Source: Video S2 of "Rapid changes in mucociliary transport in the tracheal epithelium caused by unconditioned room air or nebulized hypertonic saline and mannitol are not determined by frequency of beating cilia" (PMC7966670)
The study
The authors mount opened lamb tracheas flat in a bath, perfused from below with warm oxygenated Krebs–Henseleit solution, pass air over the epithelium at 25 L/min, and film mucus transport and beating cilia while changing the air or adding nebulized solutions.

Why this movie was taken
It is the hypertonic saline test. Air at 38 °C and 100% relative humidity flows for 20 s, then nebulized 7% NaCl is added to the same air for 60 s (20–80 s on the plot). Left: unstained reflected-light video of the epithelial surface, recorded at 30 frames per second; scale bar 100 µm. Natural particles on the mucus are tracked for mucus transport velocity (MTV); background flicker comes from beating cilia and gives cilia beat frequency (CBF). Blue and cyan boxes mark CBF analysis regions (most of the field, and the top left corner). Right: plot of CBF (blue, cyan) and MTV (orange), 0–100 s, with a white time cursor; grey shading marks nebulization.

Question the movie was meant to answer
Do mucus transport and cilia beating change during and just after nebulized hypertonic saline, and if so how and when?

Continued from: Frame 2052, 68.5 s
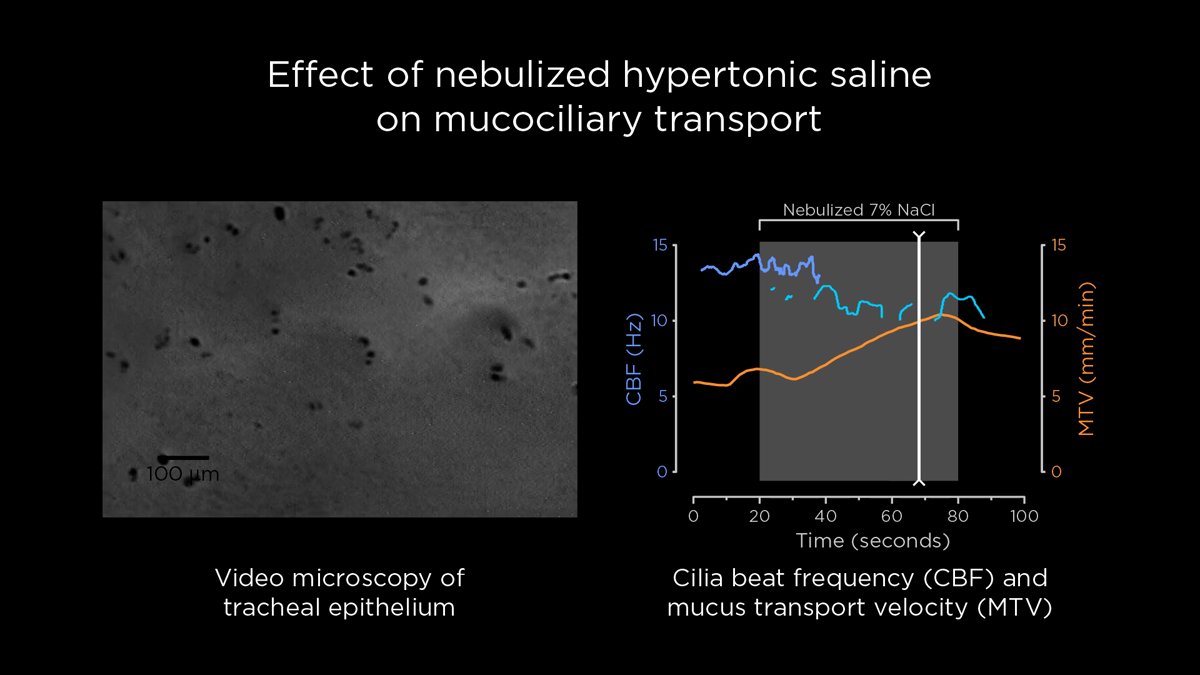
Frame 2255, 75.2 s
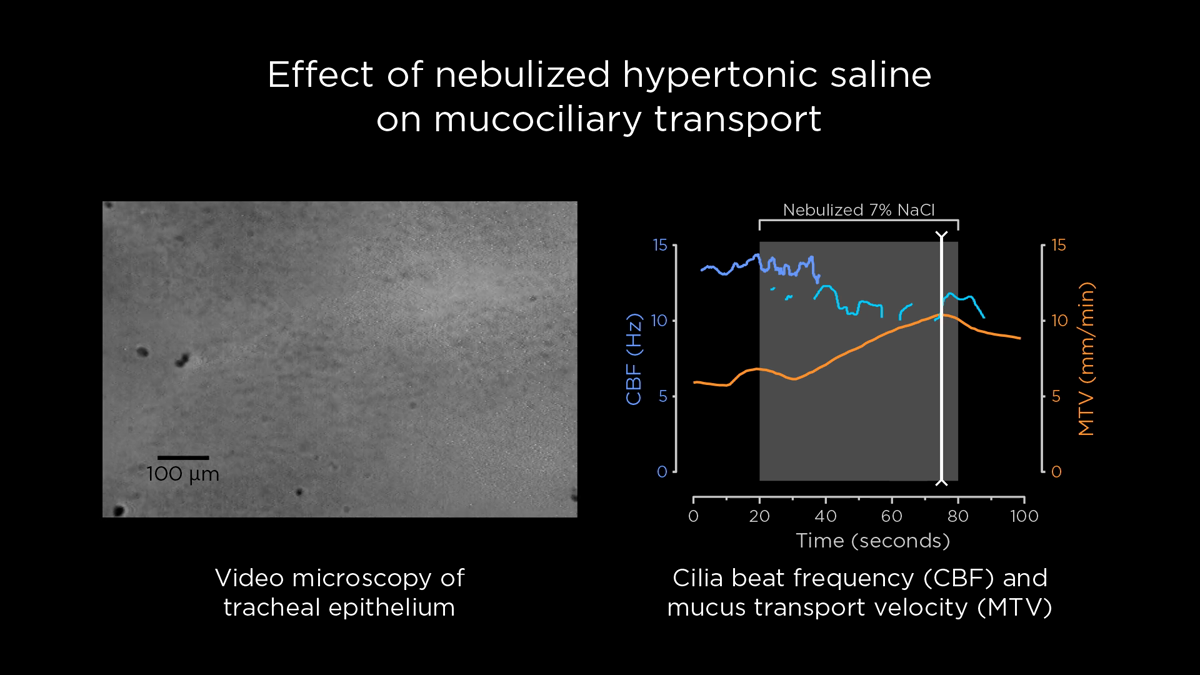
The mucus nears its fastest transport late in the saline exposure, and the rise is leveling off. Tracked particles, including a pair followed across most of the field, move at about 170 µm/s near 70 s and 175 µm/s by the end, or 10.2–10.5 mm/min, in line with the plotted peak of about 10.4, roughly 75% above baseline. The pair keeps its spacing, so the mucus still moves as a connected gel. The sheet's turn has also nearly stopped, at almost 20° from the baseline path: its lengthwise motion has nearly doubled while its crosswise motion has almost halved. The debris-rich stretch has moved on and left few particles, so the extra debris was a passing batch, not a sustained release, yet the sparser mucus is no slower.

Corner-region CBF becomes measurable again at about 73 s, near 10 Hz and starting to rise, confirming that cilia there are beating slowly. Advance per beat is thus about 16–17 µm, more than twice baseline, which still favours lower drag, better coupling or an added push over a faster motor. The fixed epithelial texture recovers slightly while saline continues, so some of its loss may be optical, but it stays below half its baseline contrast and deeper liquid over the cells remains plausible.

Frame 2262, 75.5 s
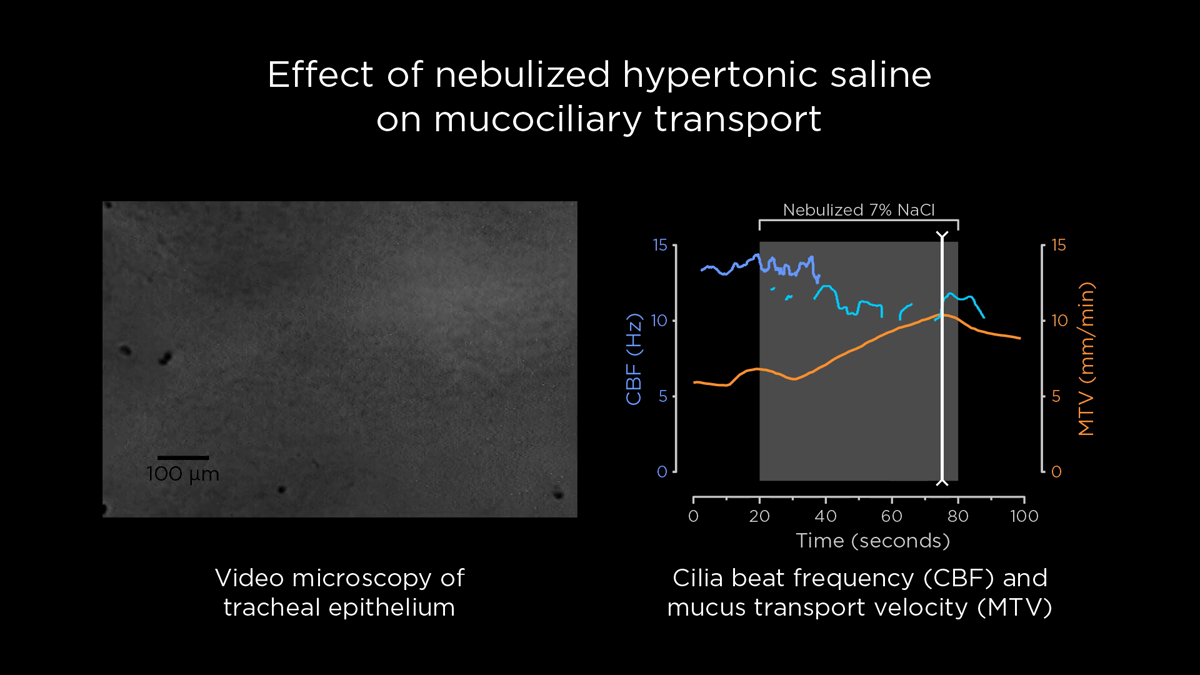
The mucus holds its peak glide, with no visible change in the saline response over this fraction of a second. Five particles spread across the field, including the close pair and a new one entering, each advance about 32–36 µm in the same slightly oblique direction. Over roughly 0.2 s this fits the plotted 10.4 mm/min, though the interval is too short to show whether the mucus has begun to slow. The pair keeps its spacing and tilt, so the sparse mucus still behaves as a connected gel across hundreds of micrometres.

Corner-region CBF is rising steeply, from about 10 toward 11 Hz around the cursor, while MTV is flat. If real, this means the local cilia are partly recovering while saline continues, and each beat no longer buys extra advance. The abrupt darkening, probably from aerosol, leaves transport unaffected but could disturb this flicker-based reading.

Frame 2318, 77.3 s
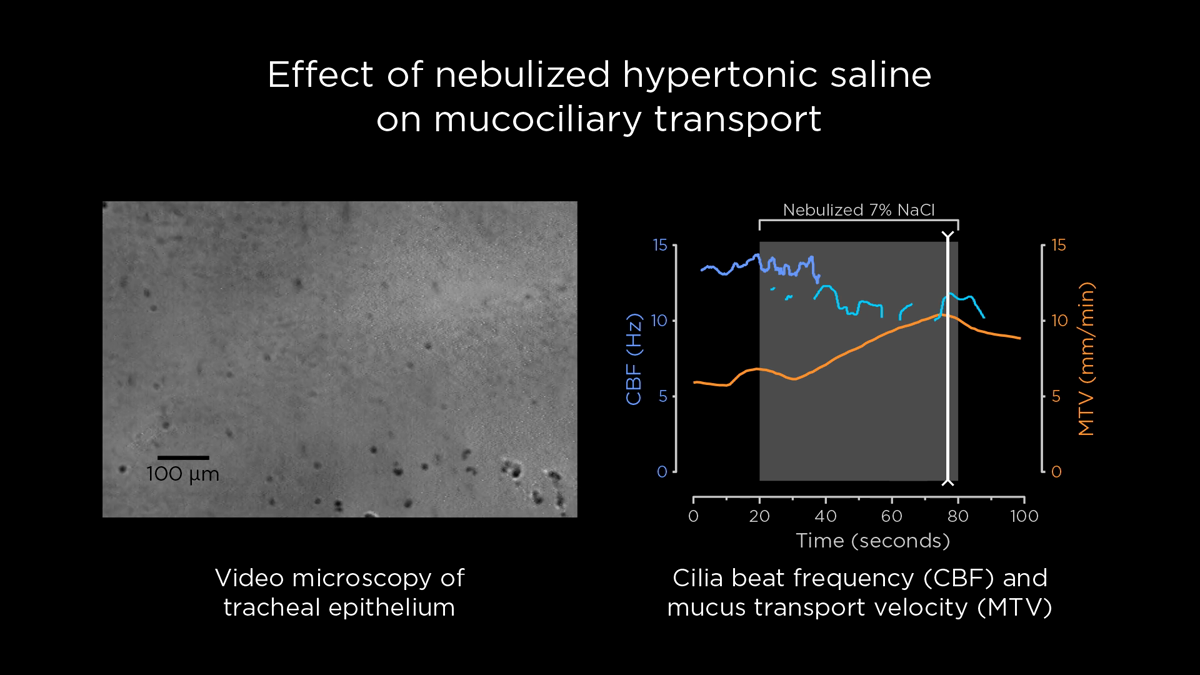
The mucus is at the top of its saline response: local cilia beat faster again, but transport gains little more. Followed particles average about 175 µm/s over the interval and 180 µm/s at its end, 10.5–10.8 mm/min, while the smoother plotted MTV has just crested near 10.3–10.4. Corner-region CBF reaches about 11.7 Hz, so advance per beat slips from 16–17 to about 15 µm, still about twice baseline. The earlier gain in load or coupling is probably no longer growing, while the ciliated cells may be recovering from osmotic shrinkage; airflow and flicker noise leave this uncertain. The field starts to brighten from about 76.5 s, so the aerosol is probably already thinning before the plotted end of nebulization.

The mucus brings in a new batch of single particles and refractile clumps along one edge of its path. They keep their spacing as they advance, so the mucus still moves as a connected gel. This supports intermittent delivery of debris from upstream. Many isolated round spots elsewhere last only a fraction of a second and mostly do not travel with the mucus; they are probably aerosol droplets passing or landing rather than mucus debris.

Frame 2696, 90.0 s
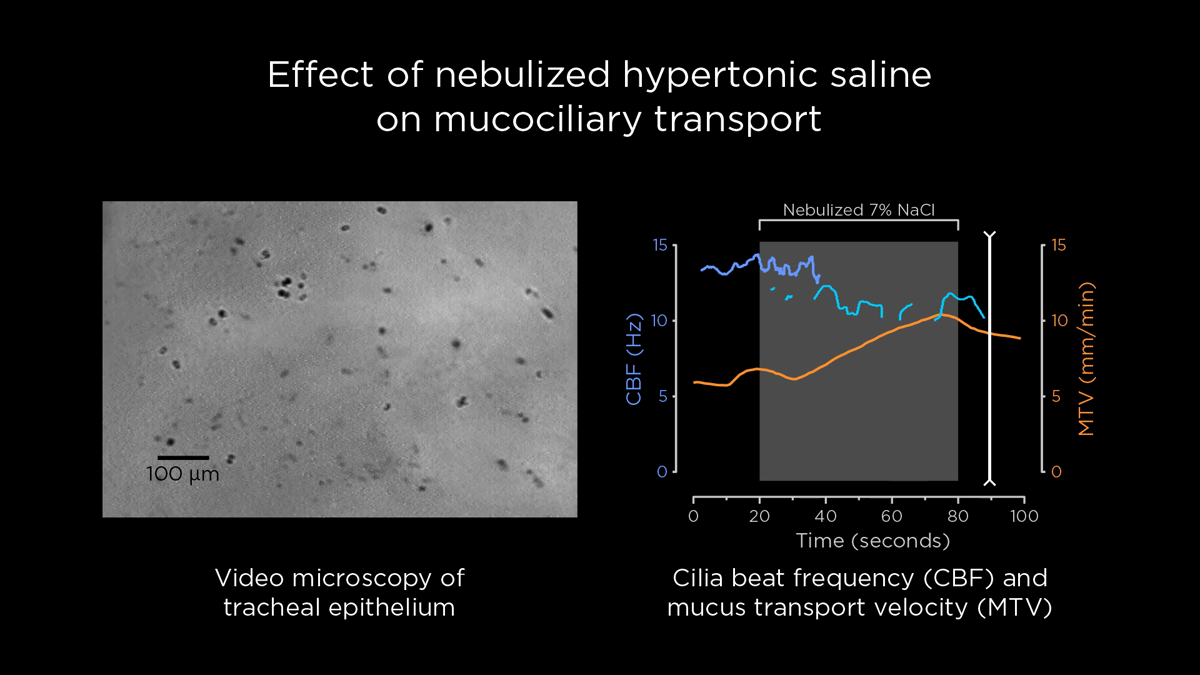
The mucus passes its peak and slows in two stages, yet ten seconds after saline stops it still moves about 55% faster than at baseline. The same particles drop from about 180 µm/s at 78 s to 170 and then 165 µm/s by 80–81 s, just as the field regains full brightness and the aerosol clears (about 78.5 s). They then ease to about 155 µm/s at 90 s (9.2 mm/min), as the plot shows more smoothly. Losing nearly a tenth of the speed within about 2 s suggests that part of the boost needed continuing aerosol, through fresh salt or a change in the gas stream. The larger part outlasts deposition, as hydrated mucus would, and the path does not turn back toward its baseline direction.

Corner-region CBF holds near 11.5 Hz while transport is already falling, so slower beating did not start the decline. CBF then drops to about 10 Hz at 88 s and is lost. The fixed epithelial texture also sinks to near nothing in full, steady light while many mucus particles stay sharp, so aerosol cannot explain either loss. Deeper or hazier liquid over the cells would fit, though defocus remains possible; in sheep trachea, longer 7% saline nebulization deepens surface liquid by over 150 µm (PMC10258716). Advance per beat is still about 14–15 µm.

A row of particles and a later cluster keep their arrangement while fresh debris arrives, so the mucus remains a connected gel.

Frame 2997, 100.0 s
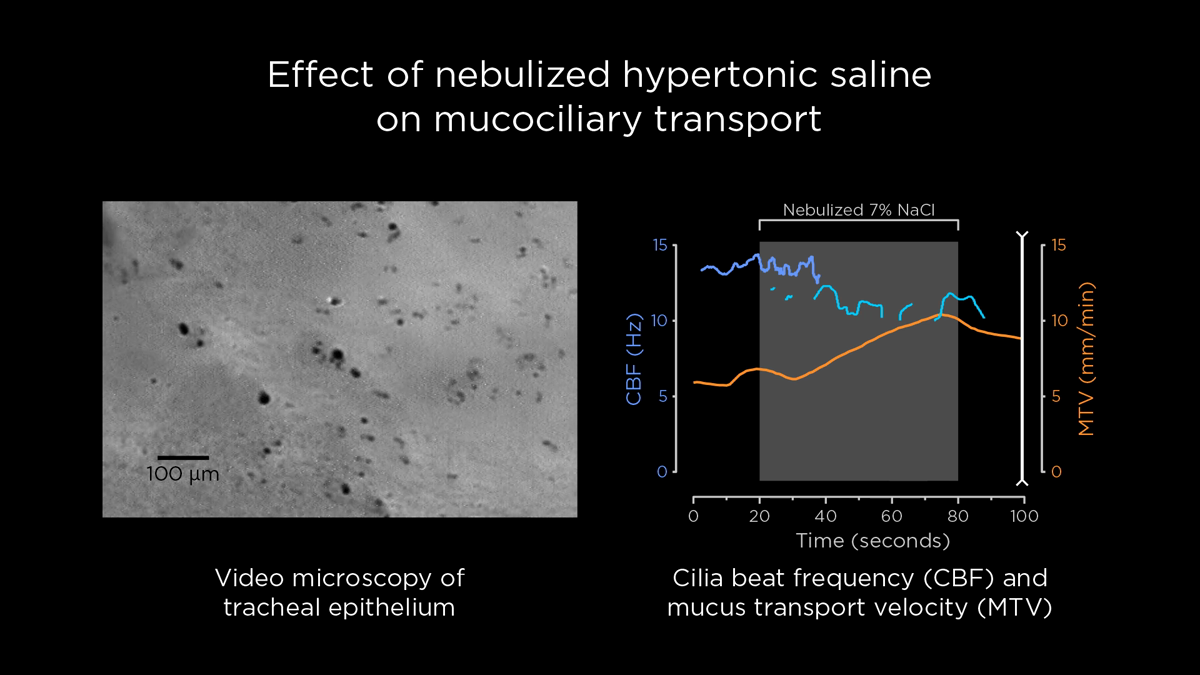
The mucus keeps most of its saline-induced speed 20 s after nebulization, and its slowing is tapering off. Tracked particles go from about 153 to 147 µm/s (9.2 to 8.8 mm/min), matching the plotted MTV decline, only about a third of the fall in the previous ten seconds. Transport ends nearly 50% above baseline, still on the turned path. Extra surface liquid probably persists, with salt and water clearing slowly.

Larger dark particles and a tight cluster of specks arrive from upstream. The cluster and a dark pair hold their arrangement, so any hydration has not visibly broken up the mucin gel.

CBF stays unmeasured, and fixed epithelial texture returns only faintly, at about a fifth of its baseline contrast, so present motor activity and advance per beat are unknown. Overall, transport rose after a lag of about 11 s and outlasted exposure, while measurable beating slowed. That fits lower drag or better coupling, perhaps with an added push that turned the sheet. This movie lacks an isotonic aerosol control, and the late CBF comes only from one corner; in sheep trachea, isotonic aerosol raised transport only slightly and left CBF unchanged, while 7% saline roughly doubled transport and lowered CBF (PMC10258716), so wetting alone is unlikely to explain it.

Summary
The tracheal epithelium clears itself by ciliary beating: cilia push a cross-linked mucus gel over a thin liquid layer, so transport depends on the ciliary motor, the gel's drag and their coupling. Under warm saturated air (0–20 s), mucus moved at about 6–6.8 mm/min while cilia beat at 13–14 Hz, roughly 7–8 µm of advance per beat. Aerosol dimmed the field from about 18.5 to 78.5 s. Transport first slipped to 6.2 mm/min near 31 s, then climbed steadily to a plotted 10.4 near 75 s. Measured beating instead fell, to 10–12 Hz in the corner region, with a brief rise to about 11.7 Hz near 77 s. As it accelerated, the sheet turned by nearly 20°, its lengthwise motion nearly doubling while its crosswise motion fell by almost half; it had not turned back by 100 s. When the aerosol cleared, transport lost nearly a tenth of its speed within about 2 s, then eased to about 8.8 mm/min. Particles kept their arrangement throughout, so the mucus moved as a connected gel, while the fixed epithelial texture beneath faded and barely returned. Osmotically drawn water probably deepened the liquid and lowered drag or improved coupling, while cell shrinkage may have slowed the motor.

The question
The movie answers this partly. Mucus transport clearly increases: after a lag of about 11 s it exceeds baseline variation by 44.4 s, peaks roughly 75% above baseline around 75–78 s and stays nearly 50% above it at 100 s. Particle tracking supports the plotted curve. Ciliary beating probably slows, but this is less certain. The whole-field trace ends near 38 s at about 12.5 Hz, the later corner trace is broken, and no reading exists after 88 s, so recovery cannot be judged. One tissue, without an isotonic aerosol control, cannot establish an osmotic cause. Two comparisons favour it: in the companion movie 20% mannitol, a different osmotic agent, also raises transport (4.3 to about 11 mm/min) and lowers CBF (12.5 to about 11 Hz), and in sheep trachea isotonic aerosol has only a small effect on transport and none on CBF (PMC10258716).

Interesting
1. The sheet turned as it sped up. Uniformly lower drag under an unchanged local push should scale lengthwise and crosswise motion alike, so airflow or neighbouring mucus may also have driven it; airflow can move normally hydrated mucus on cultured airway cells (PMC13178651). Confidence in the turn is high, in its cause low. Changing the airflow direction, or stopping it briefly, would test this.

2. Transport fell quickly as the aerosol cleared, so part of the boost may need continuing salt delivery or may come from the gas stream itself. Confidence is moderate. Isotonic aerosol switched off at the same flow would separate these.

3. Mucus advance per beat roughly doubled, to 14–17 µm. Even at an unchanged 13.5 Hz it would be over 12 µm, so I am fairly confident it rose. Tatkov's group attributes such excess to shear-thinned mucus sliding through both strokes (PMC10258716). The corner cilia may be slower regardless of saline, reading 11.5–12 Hz while the whole field read about 13–14, so true slowing may be nearer 15% than 25%. Direct high-speed ciliary imaging in every region would test both.

4. Debris arrived in batches, abundant at 44.4 and 67.8 s, sparse at 75.5 s and abundant again by 100 s. Saline may loosen upstream deposits or trigger secretion, but chance patchiness is equally possible; confidence is low. Wider-field counts with saline and sham aerosol could distinguish these.

